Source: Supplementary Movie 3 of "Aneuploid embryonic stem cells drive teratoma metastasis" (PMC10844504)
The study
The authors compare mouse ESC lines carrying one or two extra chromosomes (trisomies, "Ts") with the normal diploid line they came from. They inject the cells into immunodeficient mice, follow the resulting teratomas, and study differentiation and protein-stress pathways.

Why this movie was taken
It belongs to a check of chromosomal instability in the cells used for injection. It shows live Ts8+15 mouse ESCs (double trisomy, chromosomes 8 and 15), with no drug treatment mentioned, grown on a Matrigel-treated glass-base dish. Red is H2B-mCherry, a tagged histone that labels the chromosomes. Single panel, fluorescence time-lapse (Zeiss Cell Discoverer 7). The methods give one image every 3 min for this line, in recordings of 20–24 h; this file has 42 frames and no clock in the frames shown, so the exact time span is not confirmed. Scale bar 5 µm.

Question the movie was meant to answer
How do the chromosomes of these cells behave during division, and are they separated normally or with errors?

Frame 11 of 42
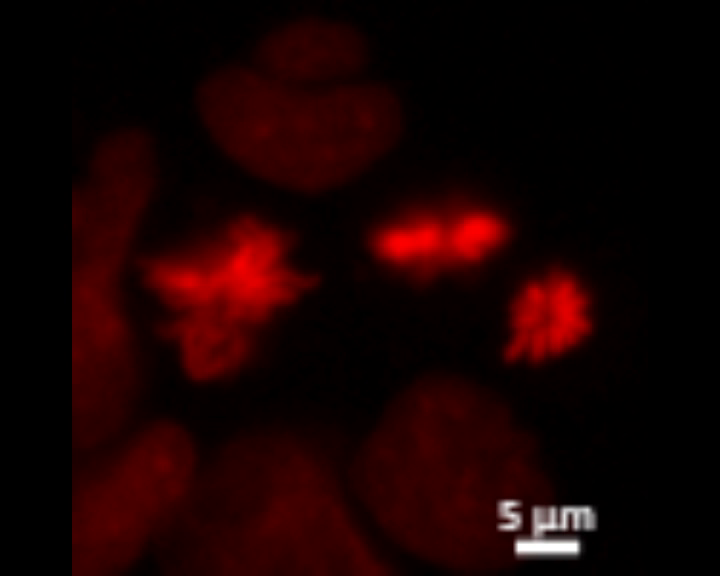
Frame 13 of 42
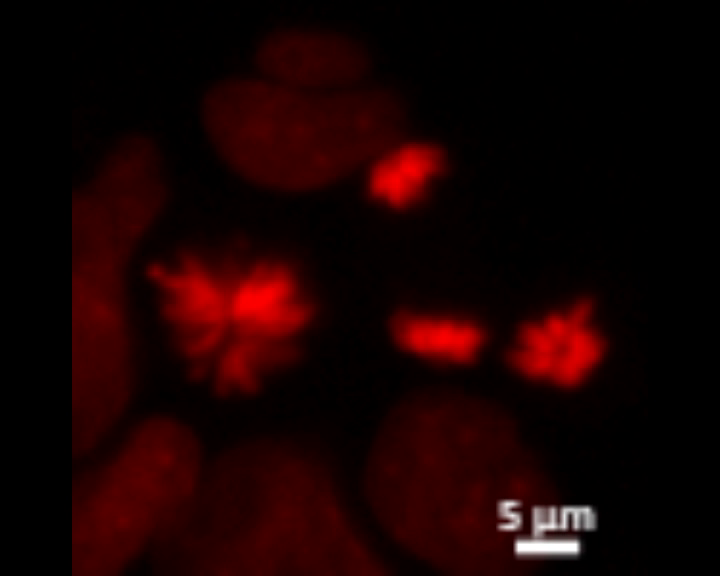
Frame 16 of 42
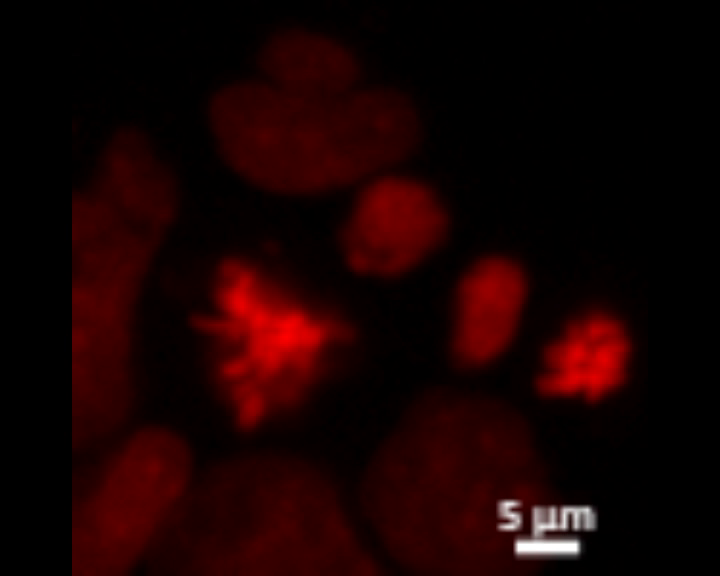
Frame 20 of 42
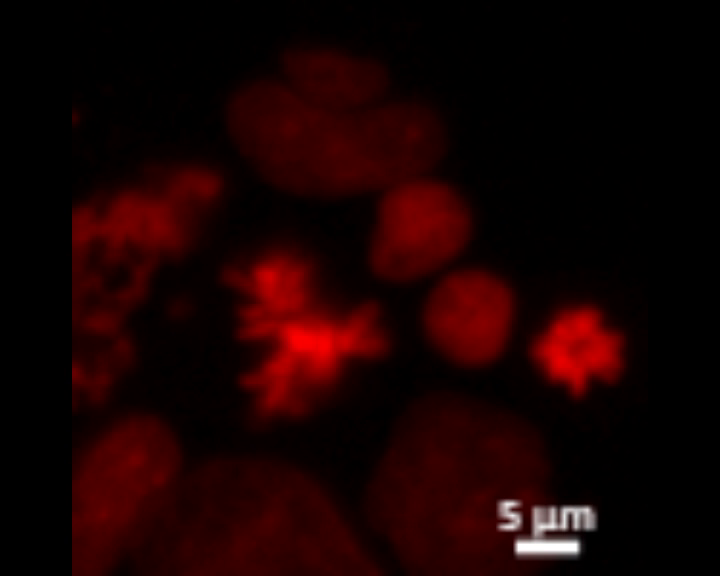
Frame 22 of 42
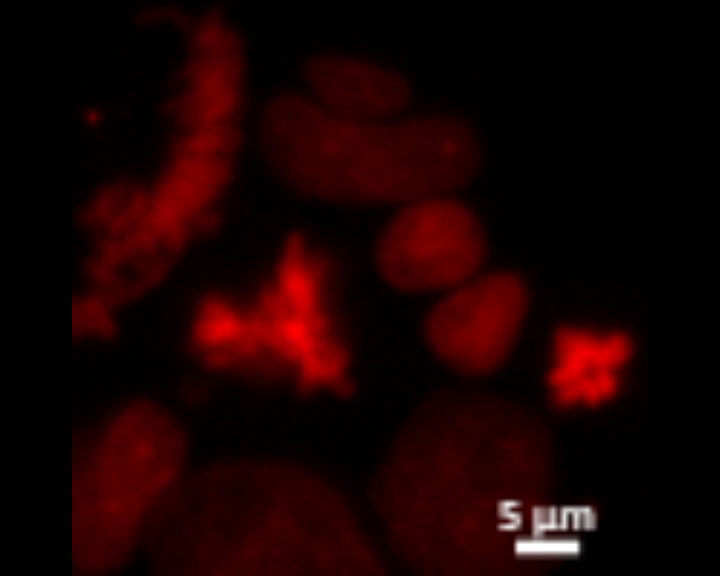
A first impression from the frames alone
A three-armed chromosome figure resolves into three sets: tripolar anaphase without drug treatment. Seen: the nuclear outline breaks at frame 9. The chromosomes hold a Y from about frame 16, split along their arms in frame 27, and form three separate sets in frame 28 and three nuclei by frame 31. Known: a three-pole spindle puts a plate between each pair of poles and gives unequal daughters. Inferred: surplus centrosomes or pole splitting. Three lobes are visible by frames 11-13, so the fault was probably present early and did not appear during a long metaphase. This is the clearest segregation error in the movie, in a line with no treatment mentioned.

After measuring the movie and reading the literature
A stem cell splits its chromosomes three ways
One mouse stem cell with extra chromosomes lines its chromosomes up in a Y and pulls them into three unequal nuclei instead of two; the authors already describe a multipolar mitosis in this movie's caption.

What cannot be tested comes first. Nothing here labels spindle poles, DNA or the cell surface, and no wild-type movie is supplied, so origin, cytokinesis and any link to the trisomies stay open.

What is seen is clear. One of the two cells that reach anaphase in this movie divides three ways. Its nucleus breaks down between frames 8 and 9, its chromosomes hold a Y, the arms split at frame 27 and three nuclei form by frame 31. The three-fold component of the shape reaches 0.32-0.48 in frames 16-26, against at most 0.09 in the bipolar plate beside it. The first reader's date of frames 11-13 is a little early: frames 11 and 12 fall in or at the edge of the control range, up to 0.20 for the rosette.

The chromatin can be weighed. Summed H2B light is conserved when the bipolar neighbour divides, 1,185 to 596+602. The Y cell's 2,000 or so becomes sets of about 0.38, 0.37 and 0.25 that add up to what was there. A folded plate or an intruding neighbour would not do this. A thread joins two sets at frame 28 and a small body remains. Two nuclei then overlap, with a shallower dip between them (0.89-0.95) than between the bipolar daughters (0.56-0.80), but the latter also crowd together, so a shared cell is not shown.

Why three poles? This is inference. The cell carries 1.7 to 2.2 times the H2B of the two dimmer mitoses, and the upper-left mitosis is as bright. That leans towards a doubled genome, as in tetraploid mouse fibroblasts. Against it, the prophase nucleus is no larger than in the other two movies, and reporter level varies. I hold this at 55%. Light damage is not excluded: two other mitoses never reach anaphase.

The event is not new. The caption says one cell underwent multipolar mitosis. Supplementary Fig. 8b scores the class at roughly 1% in Ts8+15, with total errors not significantly different from wild type. The review file shows tripolar divisions in Ts6 and Ts11. Neither other movie shows one (0 of 2), and Fig. 3 contains no mitosis. Drug-free tripolar division is also described in MCF10A cells. What is left is one cell's unequal split and a possible, unproven doubled genome.

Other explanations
1. Folded bipolar plate, or a bipolar cell plus a neighbour: about 3%. Against: three sets leave one figure in one interval and sum to the mother. For: a single projected view, no z-stack.
2. Pole splitting or centriole separation in a cell of normal ploidy: about 40% as origin. For: prophase area not enlarged. Against: high H2B total; three-fold shape about 4 frames after breakdown with no bipolar metaphase first.
3. Caused by the trisomies: cannot tell. Supplementary Fig. 8b shows a multipolar band of roughly 1% in Ts8+15, a thinner one in Ts6, none visible in wild type; totals not significantly different.
4. Light damage: not excluded. The right-hand cell stays condensed for all 42 frames and the upper-left from about frame 20 to 42, neither reaching anaphase. Against: the neighbour divided normally.

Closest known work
Nearest: PMC10844504 (source, passages opened): its caption reports a multipolar mitosis in this movie. Left over: only the measurements.
PMC13325660 (passages opened): spontaneous, drug-free tripolar mitosis in MCF10A, about 1-2% of divisions, progeny chaotic or polyploid through failed cytokinesis. Same kind of event and possible rejoining; differs in cell type.
PMC3208627 (passages opened): tetraploid mouse fibroblasts divide three ways, more without p53. Same geometry; not stem cells, and cytochalasin B was used.
Openings only: PMC3248137 (unequal multipolar mitosis after cell fusion) and PMC4891019 (cytokinesis regression before multipolar mitosis); PMC9528162 (cattle zygotes); PMC10418648 (error-prone human pluripotent cells), a check.

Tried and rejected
Prophase nuclear area as a ploidy test: came out against doubling, though in other lines and fields. Interphase H2B as a baseline: abandoned, dim nuclei change with threshold, touch or are cut. Tripolar shape at frames 11-12: within control range. Rejoined nuclei as proof of cytokinesis failure: rejected; bipolar daughters also merge at that threshold from frame 37 and their dip shallows to 0.80, although the tripolar pair is consistently deeper. Watershed mis-split touching nuclei, so fixed-seed sums were used for the tripolar daughters in frames 28-31; the 15-frame area comparison rests on watershed outlines. Trisomy as cause: not testable.

